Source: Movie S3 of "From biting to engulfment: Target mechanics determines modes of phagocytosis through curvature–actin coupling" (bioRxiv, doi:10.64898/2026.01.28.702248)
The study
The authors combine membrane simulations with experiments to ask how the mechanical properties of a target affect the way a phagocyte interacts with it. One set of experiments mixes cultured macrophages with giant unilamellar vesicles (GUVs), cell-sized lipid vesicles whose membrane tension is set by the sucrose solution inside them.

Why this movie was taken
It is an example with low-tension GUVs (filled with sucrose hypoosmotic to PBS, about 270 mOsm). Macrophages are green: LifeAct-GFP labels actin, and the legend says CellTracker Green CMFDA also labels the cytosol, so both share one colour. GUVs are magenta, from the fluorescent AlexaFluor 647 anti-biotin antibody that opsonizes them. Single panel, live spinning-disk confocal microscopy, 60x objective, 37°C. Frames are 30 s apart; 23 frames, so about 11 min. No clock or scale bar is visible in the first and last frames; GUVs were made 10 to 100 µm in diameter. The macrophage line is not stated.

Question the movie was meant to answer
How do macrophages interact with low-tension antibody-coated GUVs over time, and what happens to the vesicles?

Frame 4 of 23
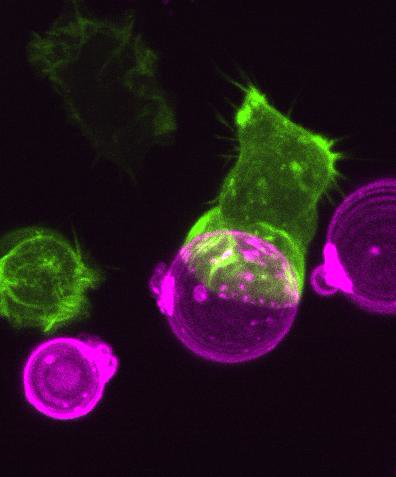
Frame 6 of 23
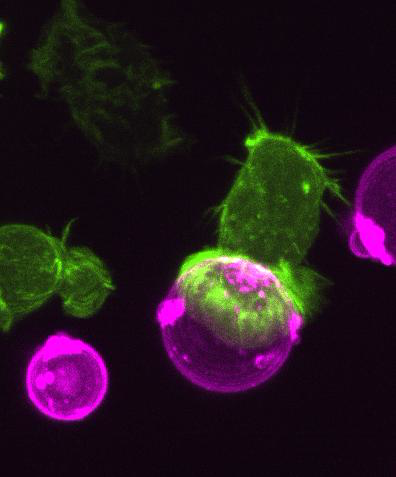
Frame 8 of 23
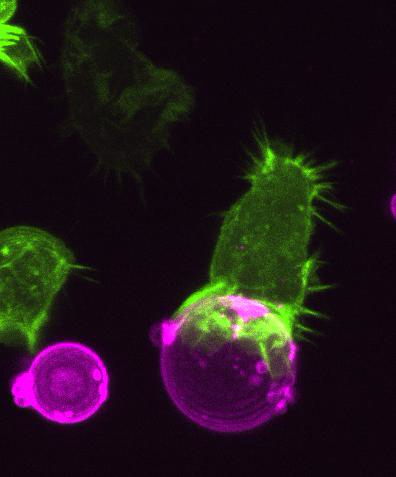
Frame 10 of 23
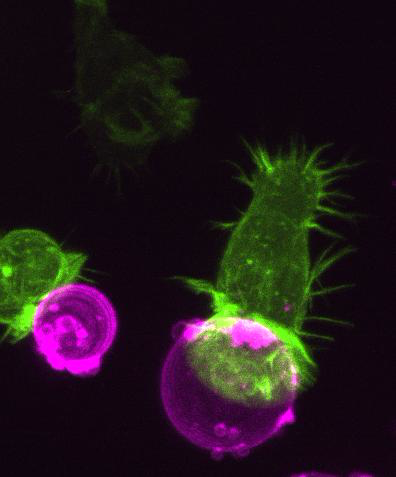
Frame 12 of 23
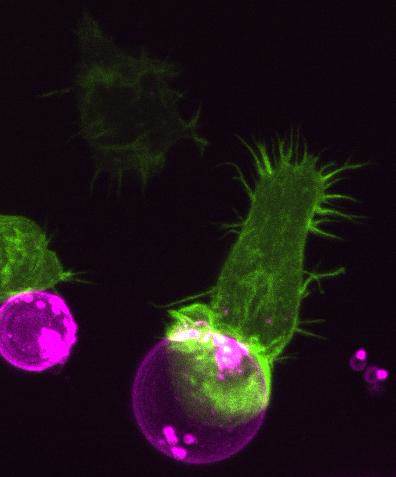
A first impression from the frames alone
Opsonin on the fluid target condenses into one central cap behind an actin lobe, resembling an immune-synapse centre. Seen: scattered opsonin grains in the contact (frames 4-6) become a compact cap (7-8), then a larger patch (11-14) and a crescent (15), while the actin lobe extends beyond it. Known: receptors and ligands on fluid bilayers can be swept inward by actin flow, as in lymphocyte synapses. Inference: a fluid target may let the cell pull ligand out of the advancing zone, starving the cup edge of antibody. That would be a reason for stalling that depends on ligand mobility, not tension alone. Rolling of a pre-existing vesicle cluster into the contact remains a strong alternative.

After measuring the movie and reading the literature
Antibody-bright clumps gather under an attacking macrophage
In two of three measured contacts between a macrophage and a soft antibody-coated vesicle, scattered antibody-bright material gathered into one patch at the contact, probably in large part clumped small vesicles, and the spreading edge was not measurably short of antibody until the cell was already retreating.

Three things first. Composition and driving force cannot be tested here: no lipid dye, receptor label, actin inhibition or immobile ligand. Gathering occurs in 2 of 3 low-tension contacts measured. The starvation idea came out against.

A macrophage grips a soft vesicle whose antibody is anchored to lipids. The first reader saw grains in the contact condense into a cap and proposed a synapse-like process that starves the edge and stalls the cup.

In the first cell the gathering is real. Objects in the contact fall from 13-16 in frames 3-5 to 2-3 in frames 12-15, and the largest object's share rises, not steadily, from 0.28 to above 0.9. Grains line the actin edge in frames 3-4 (edge/outside 1.42 and 1.27).

The cap has two sources. An aggregate outside the contact from frame 2 joins it by frame 13. Its great-circle distance from the patch is 92-127 degrees in frame 4 and 37-82 in frame 12, whichever side of the vesicle it is on, so rigid rolling alone fails. Some grains are resolved as rings, and a vesicle touched by no visible cell has a patch of similar size. That pre-existing small vesicles make up much of the cap is an inference.

Movie 4 repeats the gathering: in-contact share 0.17-0.30, then above 0.8. Its edge is no brighter than its lobe interior, however. The second cell in movie 3 does not repeat it: its vesicle's clump mostly stays on the far side.

Signal inside the lobe relative to outside stays near 1 in frames 3-13 and falls to 0.77 only in frame 14, as the lobe retracts; movie 4 shows no loss. One taut vesicle met cap-first was still engulfed. Faster dimming of the free surface than of a reference vesicle points the other way, weakly and with confounds. Projection and clipping would hide small losses.

Fig. 7B shows the patch without comment, Fig. 7C calls puncta 'bites', and searches of text and supplement found no account of antibody redistribution. The ideas are in print: edge-to-centre movement of mobile IgG clusters into a synapse-like structure (PMC4789268), and interface concentration that may halt pseudopods and favour trogocytosis (PMC3022012). PMC12716991 shows lipid in GUV bites and treats small vesicles as a confounder.

What is left is a free-standing-vesicle case of a known process, seen in some contacts, and a caution: some apparent biting may be collection of attached small vesicles. A lipid dye, cleaned GUVs and faster frames would decide it.

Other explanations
(1) True synapse-like centring of mobile IgG-receptor clusters: about 20%. For: edge-then-centre order as published. Against: rings, pre-existing aggregates, and in movie 4 the edge is no brighter than the lobe interior (edge/out 1.02-1.19, in/out 0.95-1.15), so edge enrichment is seen in 1 of 2 contacts measured. (2) Rolling and chance merging of pre-existing clumps, without active gathering: about 15%. For: clumps move freely on GUVs and the second cell gathers none. Against: the first patch builds from grains inside the contact while the aggregate is outside; great-circle distance closes; movie 4 repeats. (3) Projection or display artefact: about 5%; clipping exaggerates compactness, but not grain number or separation. (4) Edge starvation as the cause of stalling, a separate claim: about 5%. Against: inside/outside near 1 in frames 3-13 of movie 3 and at or above 1 in most of frames 2-8 of movie 4; in movie 2, 1 of 1 GUV that met the cell cap-first was still engulfed, though it was taut and smaller. For, weakly: the drop in frame 14, and free-surface dimming, 80 to 59 in frames 3-8 against 151 to 129 on a reference GUV, confounded by bleaching, focus and clipping. The projection mixes near and far surfaces, so small losses would be missed.

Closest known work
Nearest: PMC4789268 (passages opened). Macrophages on a fluid bilayer with IgG on biotin-PE form Fc receptor-IgG clusters at the leading edge, which move to the centre into a synapse-like structure. Same: lipid anchor, mobile ligand, edge-then-centre order, synapse analogy. Different: planar support, TIRF, bone-marrow macrophages, no vesicle clumps. PMC3022012 (passages opened): RAW cells and rituximab-coated B cells have antibody concentrated at the interface, and the authors propose that this may halt pseudopods and favour trogocytosis, the first reader's stalling idea; different: living targets that polarise themselves. PMC12716991 (passages opened): GUV bites carry lipid with antibody, small vesicles were removed as confounding, and raising tension switches one GUV from biting to engulfment. PMC8175083 (abstract only): tighter ligand clustering promotes engulfment. Left as new: only the free-standing GUV setting and the role of attached small vesicles, the latter inferred.

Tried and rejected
Rigid rolling alone: my first test used azimuth only, which rolling out of plane can change; replaced by great-circle ranges, which still exclude it between frames 4 and 12. Green bleed-through: avoided with the blue plane. Edge starvation: no consistent effect before frame 14. Antibody budget: abandoned because of clipping. Bleaching control: one small GUV, whose rim clips and which meets a cell from about frame 9. Second cell as repeat: negative. A first clustering script returned no output and was replaced. Three searches gave no closer match.

